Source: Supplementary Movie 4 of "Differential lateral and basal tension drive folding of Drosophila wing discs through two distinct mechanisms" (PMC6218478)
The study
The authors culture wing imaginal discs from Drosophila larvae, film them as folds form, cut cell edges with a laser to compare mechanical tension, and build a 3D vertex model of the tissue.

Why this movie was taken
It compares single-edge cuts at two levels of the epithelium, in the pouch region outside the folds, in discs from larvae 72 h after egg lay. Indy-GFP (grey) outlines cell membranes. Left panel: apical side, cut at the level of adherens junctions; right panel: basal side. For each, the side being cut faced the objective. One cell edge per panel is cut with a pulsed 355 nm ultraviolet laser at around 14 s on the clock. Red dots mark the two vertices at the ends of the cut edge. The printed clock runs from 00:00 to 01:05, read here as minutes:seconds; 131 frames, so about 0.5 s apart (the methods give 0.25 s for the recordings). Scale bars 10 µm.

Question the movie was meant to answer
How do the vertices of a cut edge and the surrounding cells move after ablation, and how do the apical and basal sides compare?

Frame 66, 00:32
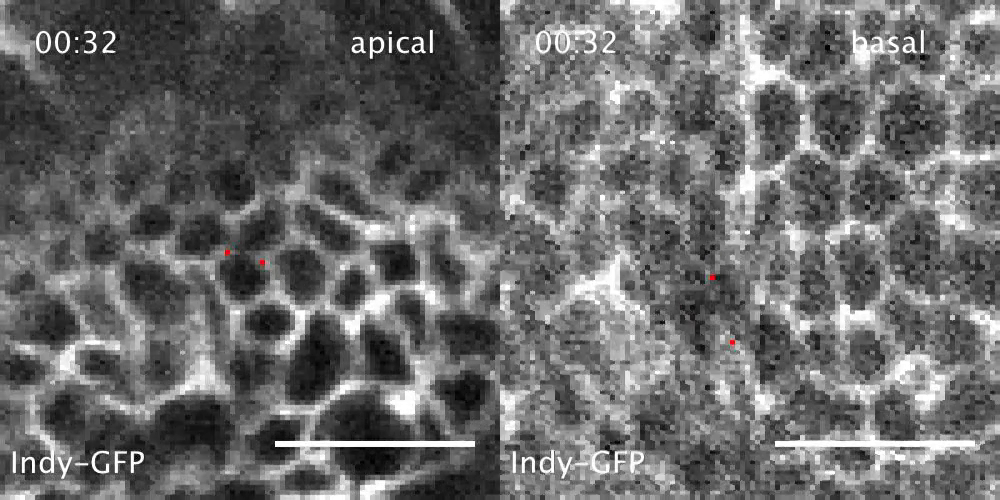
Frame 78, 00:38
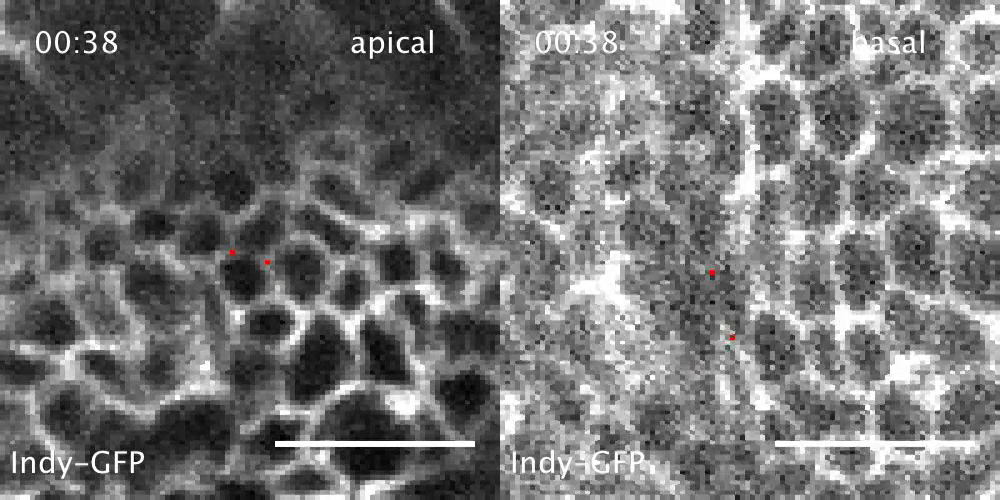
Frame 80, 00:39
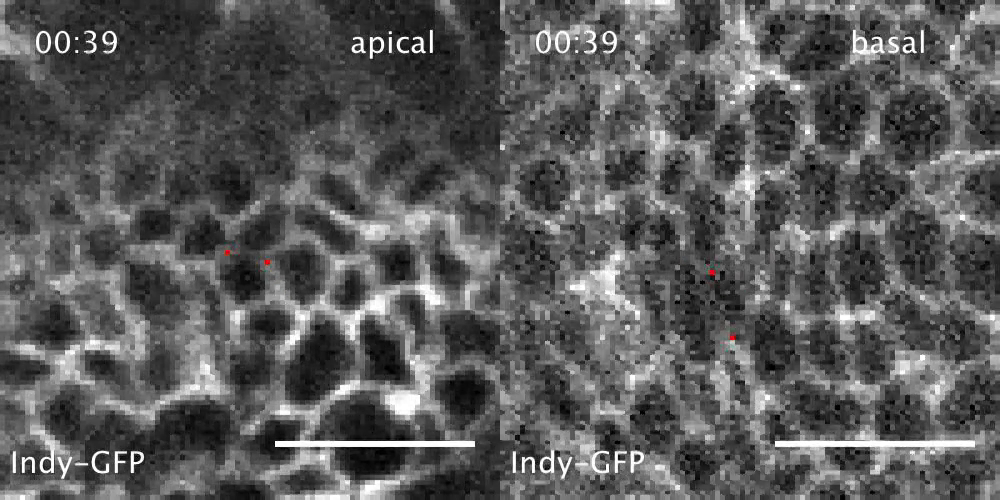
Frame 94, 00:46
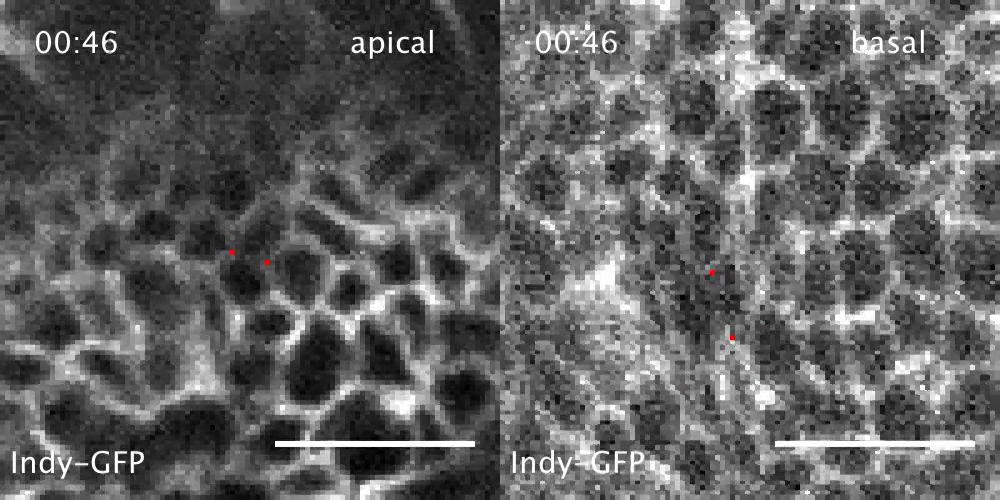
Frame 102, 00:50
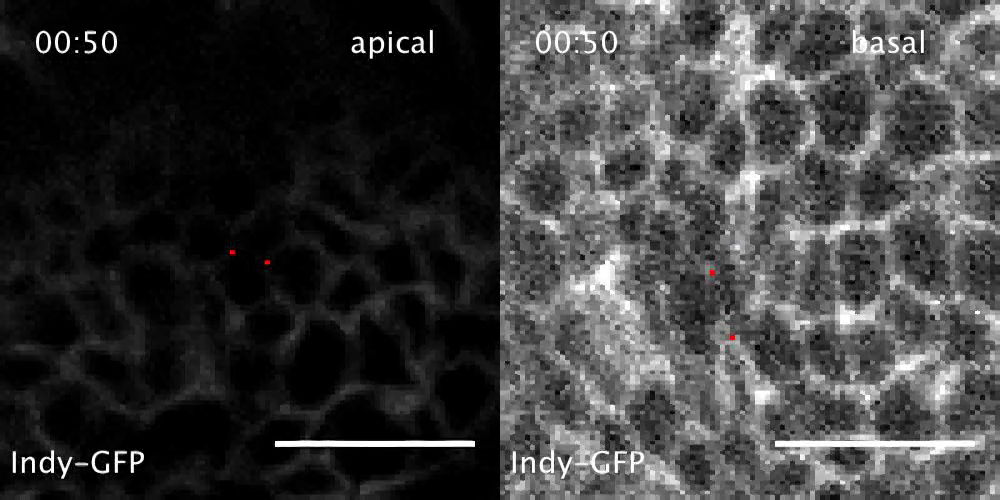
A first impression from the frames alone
A local patch around the apical cut draws in and loses its outlines late, after almost no immediate recoil. Seen: the apical vertices show no lasting separation after the cut. From about 32 s the neighbours creep toward the cut, by up to about 0.5 µm, and outlines beside it dim and blur, while cells farther away on the sharp side stay sharp. The delay and localisation do not fit passive recoil. Inference: the damaged cells may contract, with the apical surface puckering or sinking, or they may lose volume along their full height. If so, a single-plane measurement could miss a response directed along the apico-basal axis. Drift of a curved sheet through the focal plane is the main alternative, because the blurred cells border a region that was out of focus from the start.

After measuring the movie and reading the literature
Cells slowly pull in after a tiny cut
In one filmed laser cut of a cell edge on the top side of a fly wing disc, 9 of 11 nearby cells crept toward the cut starting about ten seconds later and the cut patch lost its sharp outlines, a delayed pull that did not appear after the one filmed cut on the bottom side.

What could not be tested comes first. There is one apical cut and one basal cut, with no repeats, no uncut control, no depth stack and no marker for myosin or calcium. What moves can be measured; why it moves cannot.

When one cell edge is cut, the tension along it is released and its ends spring apart. In this apical cut they do so by only one or two image pixels, in keeping with the paper's small apical recoil. The first reader saw something slower afterwards, and it is there. For about ten seconds the neighbours stay put: 0 of 11 cells lying 2.5-6 µm away move inward by more than 0.05 µm, as before the cut. By the end of the film 9 of these 11 have done so. The movement starts at frame 50 (48-52) and continues steadily without plateau. The two exceptions lie below the cut, where the tissue as a whole shifts slightly downward. After the basal cut there is no such late change: 4 of 9 cells are inward early and 4 of 9 late.

Over the same period outlines within 3 µm of the apical cut lose about half their contrast, while farther boxes in the same strips keep theirs. Simple artefacts do not explain this. Imposed dimming and blur create no inward flow; cells left and right of the cut move in opposite directions, which a drifting focus would not produce; and the missing light grows 2.6-fold after the first darkening.

Some measurements weaken the story. Visible cell area falls in 4 of 4 cells nearest the cut, but one far cell shrinks almost as much. Just outside the centre, membranes dim without the cell interiors brightening, which suggests loss of membrane signal as well as blur. The lower of the two cells sharing the edge moves outward.

The best reading is that the cut patch shrinks and draws its neighbours in (0.75). Active contraction is plausible, since fly cells contract within a minute when a 355 nm pulse releases calcium in them, but a leaking, collapsing cell could look the same; I put active contraction at 0.45. Whether the surface sinks or rises is unknown.

The figures and text examined do not report this: apical plots end at 5 s and pictures at 20 s, and the other recoil panels use the first 0.25 s. The paper's tension estimate is therefore untouched. Wound-induced contraction is a known kind of response; what is left as new is one early, small example after a single-edge cut.

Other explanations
1. Passive collapse: the damaged cell leaks, loses membrane and volume, neighbours fill in. For: slow, local, signal loss without lumen filling at 1.75-3.5 µm; delayed lysis over minutes is known around pulsed-laser wounds. Against: nothing decisive. About 0.35; it is one form of the local shrinkage above.
2. Focus drift of a curved, tilted sheet. For: the cut borders the out-of-focus edge; net downward shift; lower cells do not converge. Against: farther boxes in the same strips keep 0.80-1.26 of their contrast; left and right cells move in opposite directions. About 0.1 as main cause; part of the downward shift is likely.
3. Bleaching or GFP loss alone. For: explains the immediate drop on both sides. Against: late deficit grows 2.6-fold; cannot move sharp outlines. About 0.05.
4. A spontaneous apical pulse. For: Suppl. Fig. 7 plots apical area fluctuations over 100-200 s in H/P fold cells. Against: this is the pouch, and onset and centre match the cut. About 0.05; no uncut control.
5. Display scaling or dark frame 102: excluded by normalisation and by replacing that frame.
6. Slow viscoelastic recoil: wrong sign along the edge. It was not tested separately perpendicular to the edge, but an onset delayed by 10 s does not fit it.

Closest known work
Nearest opened: PMC6893293 (passages read). Same: 355 nm light, single fly epithelial cells, contraction within a minute (about 50% in area). Different: caged calcium, no cut, embryo, Rho-kinase dependence and myosin shown. Left as new: a delayed inward movement after a single apical edge cut in a wing disc, cause unknown, n = 1.
PMC3718973, Antunes et al. 2013: tried, not in the open collection, not read. Recalled as actomyosin flow and constriction after laser wounds in pupal notum; PMC4980486 mentions coordinated flow and constriction on notum wounding. Possibly closer than anything opened.
PMC4980486 (passages read): calcium waves in stressed wing discs; no edge cuts in the passages read.
PMC9076686 (passages read): single-cell laser wounds, pupal epidermis; margin contraction from about 5 min.
PMC8476025 (passages read): damage zones and delayed lysis around 355 nm wounds, much larger.
PMC4315591 (passages read): wing disc healing over hours.
PMC3629559 (abstract only): instant calcium flash after laser wounding.

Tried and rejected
Per-frame autoscaling and dark frame 102: removed by normalisation and replacement. Dimming or blur faking flow: rejected with synthetic images. Smoothing of the flow method creating convergence: rejected by tracking cells separately (9 of 11). Uniform focus drift: rejected with boxes in the same strips. Bleached spot spreading by diffusion: the deficit grows. Area shrinkage as main evidence: dropped to weak support, because far cells scatter almost as widely; basal areas unusable. 'Lumens fill in' as proof of defocus: withdrawn, they only return to the pre-cut level. First attempt at separate tracking failed on a software argument and was redone with another method. Red dots for late movement: unusable. Basal outer rings after frame 79: not interpreted, possible focus shift.

